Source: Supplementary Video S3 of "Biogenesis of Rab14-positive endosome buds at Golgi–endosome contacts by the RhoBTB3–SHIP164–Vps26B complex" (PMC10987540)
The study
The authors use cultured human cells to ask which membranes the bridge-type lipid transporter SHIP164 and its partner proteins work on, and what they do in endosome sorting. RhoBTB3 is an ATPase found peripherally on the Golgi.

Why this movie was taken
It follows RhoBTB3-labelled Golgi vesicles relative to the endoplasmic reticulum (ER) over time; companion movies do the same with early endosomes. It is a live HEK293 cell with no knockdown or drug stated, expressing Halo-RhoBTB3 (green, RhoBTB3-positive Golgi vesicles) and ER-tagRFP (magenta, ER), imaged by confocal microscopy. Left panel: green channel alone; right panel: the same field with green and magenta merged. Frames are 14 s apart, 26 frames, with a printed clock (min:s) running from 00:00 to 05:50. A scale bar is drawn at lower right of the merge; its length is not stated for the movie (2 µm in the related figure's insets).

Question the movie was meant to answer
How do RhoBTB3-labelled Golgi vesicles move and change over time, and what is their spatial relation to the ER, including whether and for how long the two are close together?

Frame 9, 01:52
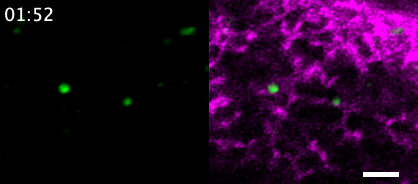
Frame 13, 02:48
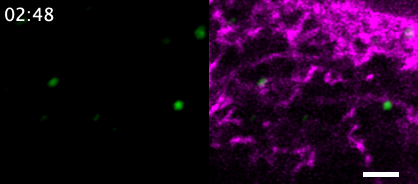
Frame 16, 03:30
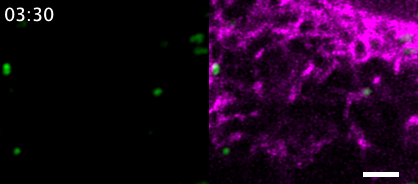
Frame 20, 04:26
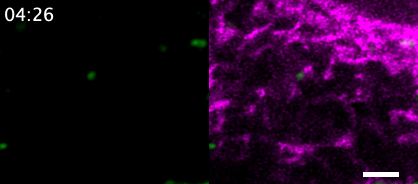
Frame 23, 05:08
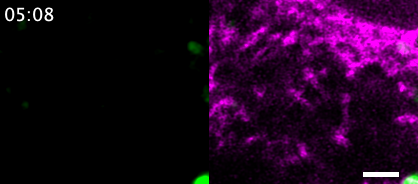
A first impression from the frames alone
The free end of an ER strand follows a moving RhoBTB3 vesicle. From 03:02 to 03:58 the upper end of one ER strand repeatedly lies at or near the second vesicle. It reaches it at 03:02 and 03:16, bends sideways to meet it at 03:30, separates partly at 03:44 and again ends at it at 03:58, while the strand's base stays put. A strand end that changes direction with the vesicle is stronger evidence of coupling than overlap alone. ER tubules are known to hitchhike on endosomes and lysosomes. The same behaviour with a RhoBTB3 carrier would be worth reporting. A shared microtubule or chance remains possible.

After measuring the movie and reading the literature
ER touches a moving vesicle; pulling not shown
In one cell, ER signal stayed with one moving RhoBTB3-labelled vesicle in four successive frames, but the nearby ER strand was present and bent before the vesicle came and stayed after it left, so the movie does not show that the strand follows the vesicle or is pulled by it.

Whether the vesicle moves the strand cannot be tested at 14 s per frame without a microtubule label, and the one position test possible was not significant. What follows concerns one vesicle and one strand in one cell.

An ER strand rises from a brighter node in an ER-poor region, and a RhoBTB3 vesicle passes its upper end. The first reader saw the strand end follow the vesicle from 03:02 to 03:58. The closeness is real in four of those five frames. ER signal under the vesicle is at background in frame 12, slightly raised in 13, high in 14-17 and near background in 18, while green is equally bright in 12, 13 and 18, so bleed-through is not the cause. Shifting the same track in space and time matches the mean excess in only 0.6% of overlapping copies, and along the same track the signal peaks at the true time. Frame shuffling gives p=0.016. The window was chosen after looking. A slower vesicle shows a weaker excess over frames 11-15 (6% of shifted tracks), but less ER than its surroundings at frames 5 and 10.

Following is another matter. Strand-top and vesicle positions correlate at r 0.65-0.69, permutation p about 0.10, five frames. The ridge match gives p=0.68; a tip test gave p=0.017 but mis-traced a frame. The path from node to vesicle is clear but hardly specific to its frame (p=0.058). The strand leans to the same place in frame 11 with no vesicle detected, persists through frames 19-26, and bends modestly at 19-20 and 26. This partly meets the reader's own refuting condition. The node also shifts later.

I favour brief apposition of a mobile, pre-existing ER tubule and a vesicle, without pulling (about 62%, inferred). A shared microtubule is one untested cause. Coupling stays possible (about 22%).

The paper reports transient contact, mostly under 10 s, and plots durations; its stills mark the other vesicle and I found no strand following. Supplementary Fig. S2 places peripheral RhoBTB3 vesicles in the trans-Golgi class. This movie cannot resolve contacts under 10 s. The nearest work I opened reports ER hitchhiking on lysosomes; ER growth by attachment to endosomes, lysosomes and mitochondria is cited elsewhere. Only the partner would be new, and one undemonstrated event does not establish it. The other two movies have no ER channel.

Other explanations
1. Coupling: ER tubule end or patch tethered to and moved by the vesicle. For: ER signal time-locked to the track, bends at f14 and f16, r 0.65-0.69. Against: p about 0.10 and 0.058, ridge match 0.68, strand bends without the vesicle, ER excess only 6 at f18 although the strand reaches up to the vesicle. About 22%.
2. Chance overlap in a busy optical section. For: weak excess over other puncta. Against: 0.6% of shifted tracks match. About 10%.
3. Technical: bleed-through, drift and panel offset tested and rejected; ER-tagRFP carried inside the vesicle is disfavoured by low signal at f12 and f18; lag between channels untested. About 6%.

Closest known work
Nearest opened: PMC8302662, ER hitchhiking on motile lysosomes in neurons, citing Arl8b and SKIP as required. Same: ER moving with a motile organelle. Differs: lysosomes, and there shown as such.
PMC10987540 (opened): same movie, transient contact; no strand motion.
PMC11494354 (opened): cites ER tubule growth by attachment to endosomes, lysosomes and mitochondria, and spontaneous junction sliding.
PMC11318672 (opened): mitochondria hitchhike on ER tubules.
PMC7291084 (opened): RhoBTB3 on carriers at the Golgi-ER interface; no ER-strand motion in passages read. Peripheral vesicles here look trans-Golgi, so it may not be the same carrier.
PMC7744115, PMC3608491, PMC4674278: not openable.
Left as new: only the partner, a RhoBTB3 trans-Golgi vesicle, and only if coupling were proven.

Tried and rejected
Bleed-through, drift, panel offset. Crude tip finder p=0.017, dropped because it mis-traced f18 and f24 and hit its upper limit; same run gave ridge-match p=0.68. Minimal-cost path: direction-specific but not frame-specific. Corridor trace: p about 0.10. Track-shift control added on review: ER signal at the vesicle is time-locked, which strengthens apposition but not pulling.

